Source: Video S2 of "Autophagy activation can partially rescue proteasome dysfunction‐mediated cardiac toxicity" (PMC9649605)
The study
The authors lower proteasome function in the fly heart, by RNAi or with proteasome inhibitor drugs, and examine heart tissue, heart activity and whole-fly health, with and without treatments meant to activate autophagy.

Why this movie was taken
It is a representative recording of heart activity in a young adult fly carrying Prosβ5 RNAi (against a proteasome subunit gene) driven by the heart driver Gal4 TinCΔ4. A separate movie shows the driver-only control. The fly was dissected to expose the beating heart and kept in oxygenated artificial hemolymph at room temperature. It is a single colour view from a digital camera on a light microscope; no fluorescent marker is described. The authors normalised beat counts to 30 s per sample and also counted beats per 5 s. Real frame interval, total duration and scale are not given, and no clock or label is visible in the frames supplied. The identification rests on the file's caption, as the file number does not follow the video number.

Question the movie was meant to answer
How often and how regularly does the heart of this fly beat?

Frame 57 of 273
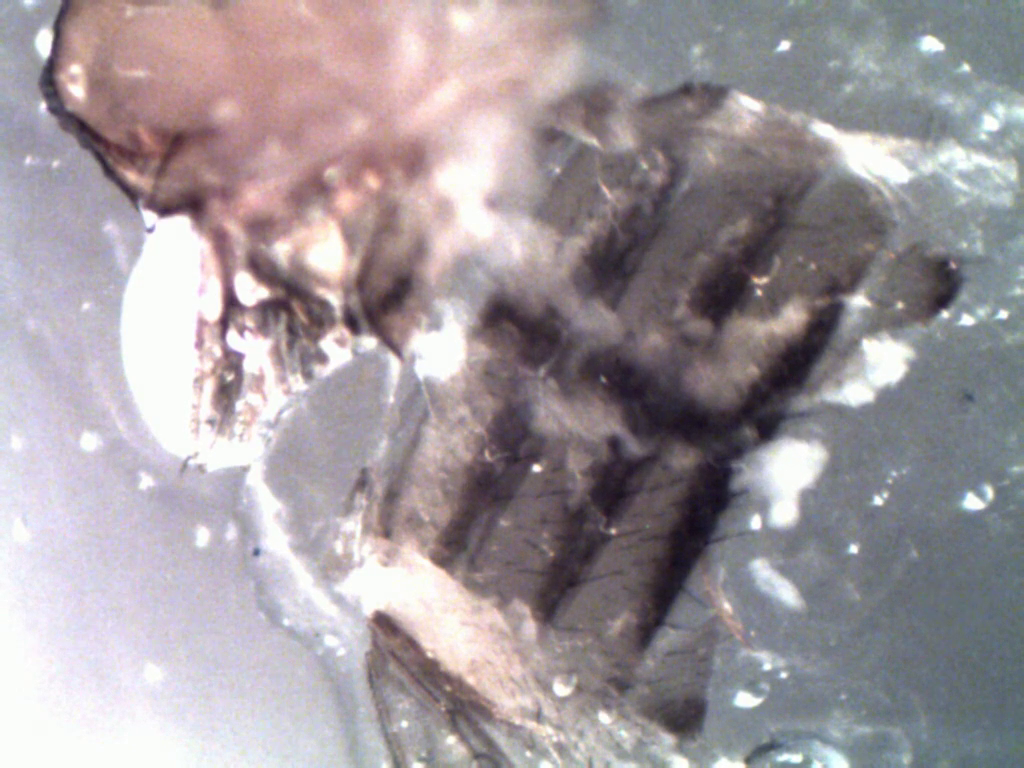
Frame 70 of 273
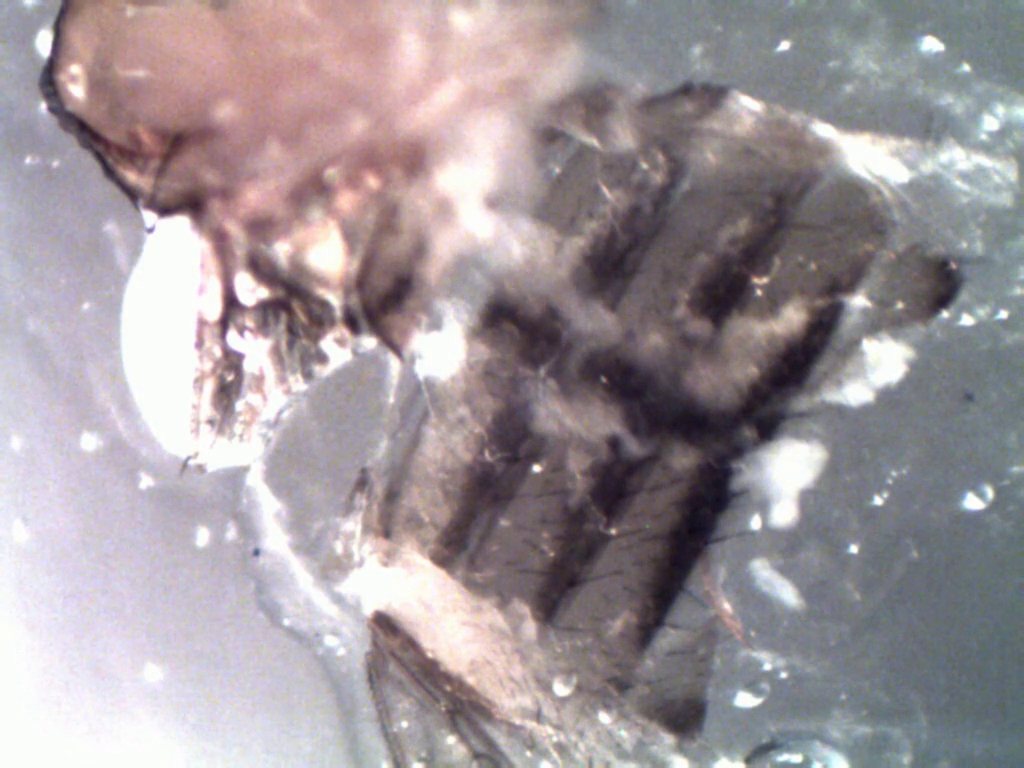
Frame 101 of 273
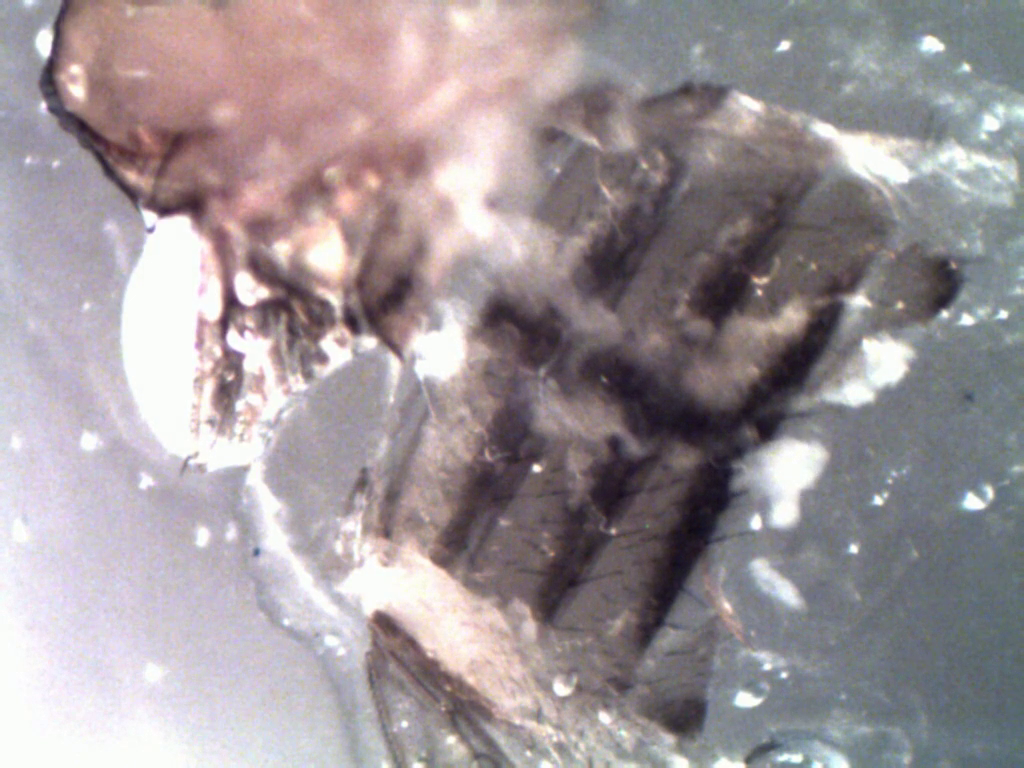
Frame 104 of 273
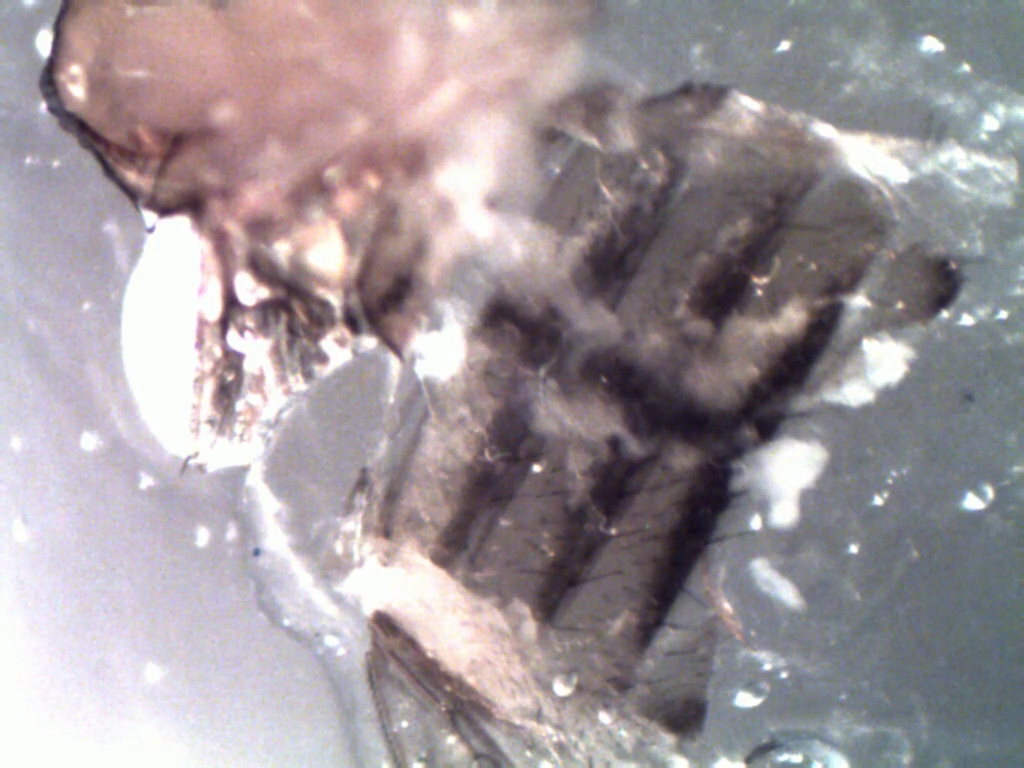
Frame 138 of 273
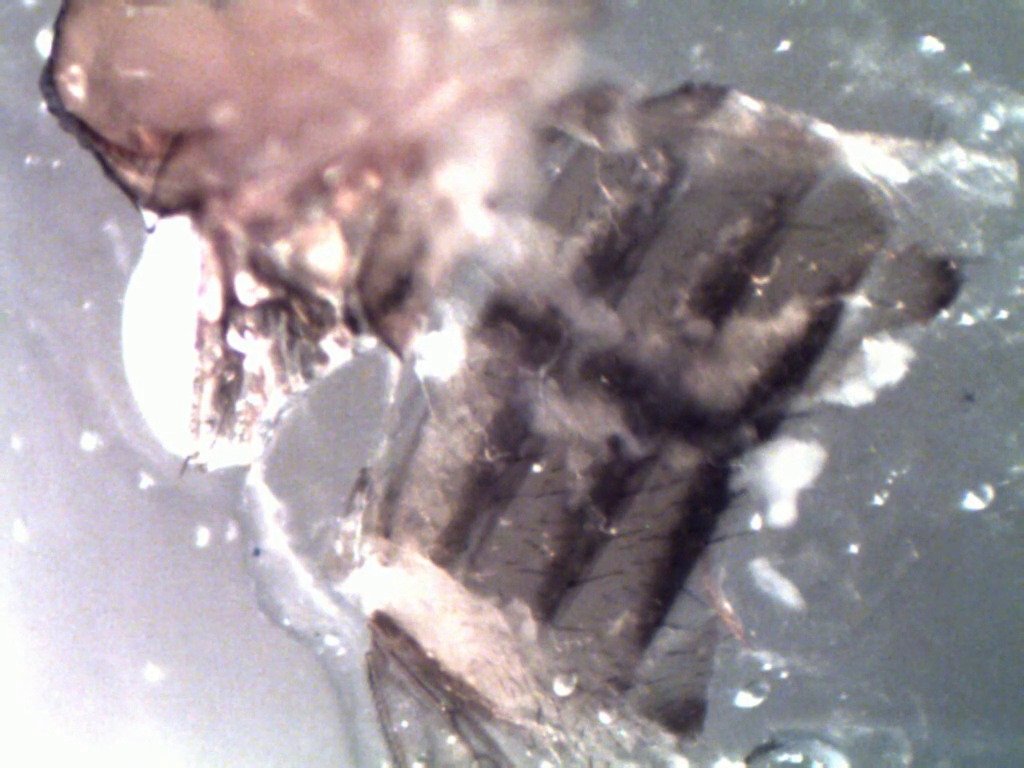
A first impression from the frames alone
The complete run slows progressively before stopping, but starts abruptly at its fastest pace. The notes give about 27 beats in frames 38-101 (about 2.4 frames per beat), then about ten in 105-138 (about 3.4), then beats at 139, 143 and 148 and silence. Strength does not fall. Inference: a fast start, growing intervals and a sudden stop at unchanged strength resemble a bursting oscillator with slow negative feedback, in which something accumulates during beating (intracellular sodium, calcium or a slowly building outward current) and clears during silence. Random conduction failure would not predict ordered slowing. The second run, 218-273, keeps about 2.5 frames per beat, but it is cut off before the age at which the first run slowed, so it neither confirms nor contradicts this.

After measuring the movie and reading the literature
Fly heart slows before one long stop
In one fly with a weakened heart proteasome, the only run of beats filmed from start to stop slowed over its second half and then ended without its last beats getting weaker.

The tests that the mechanism needs could not be run or did not support it. Only one run was filmed from start to stop, so slowing before a stop is seen in 1 of 1 complete runs, in one fly. Whether pause length follows run length, and whether blocking pumps or channels matters, cannot be tested here. The second run shows no overall trend once hand-placed beats are removed (rho 0.00), and no other movie gives a supported repeat, 0 of 5.

What is seen is still clear in the late part of the run. The heart rests, starts at frame 38, and after a slow first interval beats about every two frames. Later intervals reach about three frames, and the last three are 4.0, 4.3 and 4.6 before 69 silent frames. From frame 68 the trend holds with unmistakable beats only (rho 0.69, p=0.0002), and from 98.5 too (rho 0.70, p=0.0015). Over the whole run it is weaker with strict beats (rho 0.39, p=0.012), because fast beats are poorly sampled. The shape may be smooth or two steps. The last beats are strong, although peaks dip at 80-101. The claimed start at the fastest pace fails in both starts.

Late beats are well resolved: those that straddle frames show in both, and the gaps between are nearly empty. Fixed-rate dropping does not give the late pattern. My registration test was insensitive and is withdrawn. A mechanical influence is therefore less well excluded: only the rear fragment moves at the stop, but scene brightness changes occur near 101 and 213. The rear fragment also slows by 15%, so it is only a rough check on the camera.

In the bortezomib movie one sequence of intervals lengthens from 10.6 to 33.9 frames, but shuffling gives such a rise in 12% of trials. The clearest pause in the Atg8a movie comes without slowing.

The paper reports irregular rhythm and plots beats per 5 and 30 s in Figs 2, 3, 5, S5 and S6, never interval order. The nearest work is in larvae, where bradycardia precedes pauses and the rate is raised for 3-5 s after an arrest (PMC2932686). What remains new is one spontaneous adult case. A real fall in rhythm generation is the best account; its cause is untested. Long, fast recordings of many runs would decide.

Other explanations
Changing outside drive (nerve, peptide, saline, oxygen, temperature), about 0.2. For: nothing here isolates the heart. Against: nothing specific. Not excluded.

Mechanical inhibition, about 0.12. For: it causes bradycardia and diastolic pauses in larval fly hearts. Against: the difference image around frames 146-150 shows only the moving rear fragment. I withdraw the registration test: it recovered only 0.15 pixel of a known 1-pixel shift. The cuticle signal does change near 71, 101 and 213, with scene-wide brightness; 101 lies close to the move to 3-frame intervals and 213 just before restart, so a link is not excluded.

Conduction failure or dropped beats, about 0.08. Against: fixed-rate random dropping never gave twelve successive intervals of 2.6-4.1 frames in 4,000 trials at each of four rates; this range was set after seeing the data. The last three intervals could be 2:1 block, though slowing remains without them (rho 0.78).

Sampling, about 0.07. For: beats are missed or weak in the fast part, and the strict count changes little with run age. Against, for the late part: straddling beats show in both frames (143/144, 196/150), and late frames more than 0.9 from a listed beat reach only 32.

Chance pattern or slow random drift in one run, about 0.05 beyond the above. Permutation tests assume independent intervals.

Camera rate change, about 0.03. For: the rear fragment's period also rises 15% (9.0 to 10.3 frames) from 38-100 to 104-148, and it varies to 12.3 later, so it is a poor clock. Against: heart intervals rise more, and there are no duplicate frames.

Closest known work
PMC2932686 (opened), nearest. Same: fly heart; strong bradycardia before periodic 30-40 s pauses with spontaneous restart after osmotic shock; rate falls before a crawling-related arrest; raised rate for 3-5 s after an arrest. Differs: larva, provoked mechanically, normal proteasome. Left as new: one spontaneous case in an adult proteasome-knockdown heart, with intervals followed beat by beat.

PMC4087024 (opened). Same: asystoles and bradycardia in adult fly hearts, commoner with age, and asystoles with CaMKII inhibition. Differs: events counted; no interval order before them in the passages read.

PMC5459509 (opened). Same: rhythm disturbed by altered fly heart currents (KCNQ, sei). Differs: short multi-peak action potential bursts, not runs of tens of beats.

PMC8198068, PMC10444573, PMC11383233 (not opened; search listings): sodium in a mouse pacemaker model and pump-driven bursting in neurons; plausibility only.

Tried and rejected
Against my reading: the run 2 trend vanishes without hand-placed beats (rho 0.00); strict beats weaken the whole-run trend in run 1 (0.39); the S5 rise is within chance (P=0.12); S3's clearest pause has no slowing; the rear fragment is an unsteady clock. Withdrawn: cuticle registration, which failed its known-shift control. Rejected for the late run: dropped beats at fixed rate, alias, duplicate frames. Not testable: pause length against run length, drugs, higher frame rate. Ten searches found no paper describing this exact pattern in adult flies.

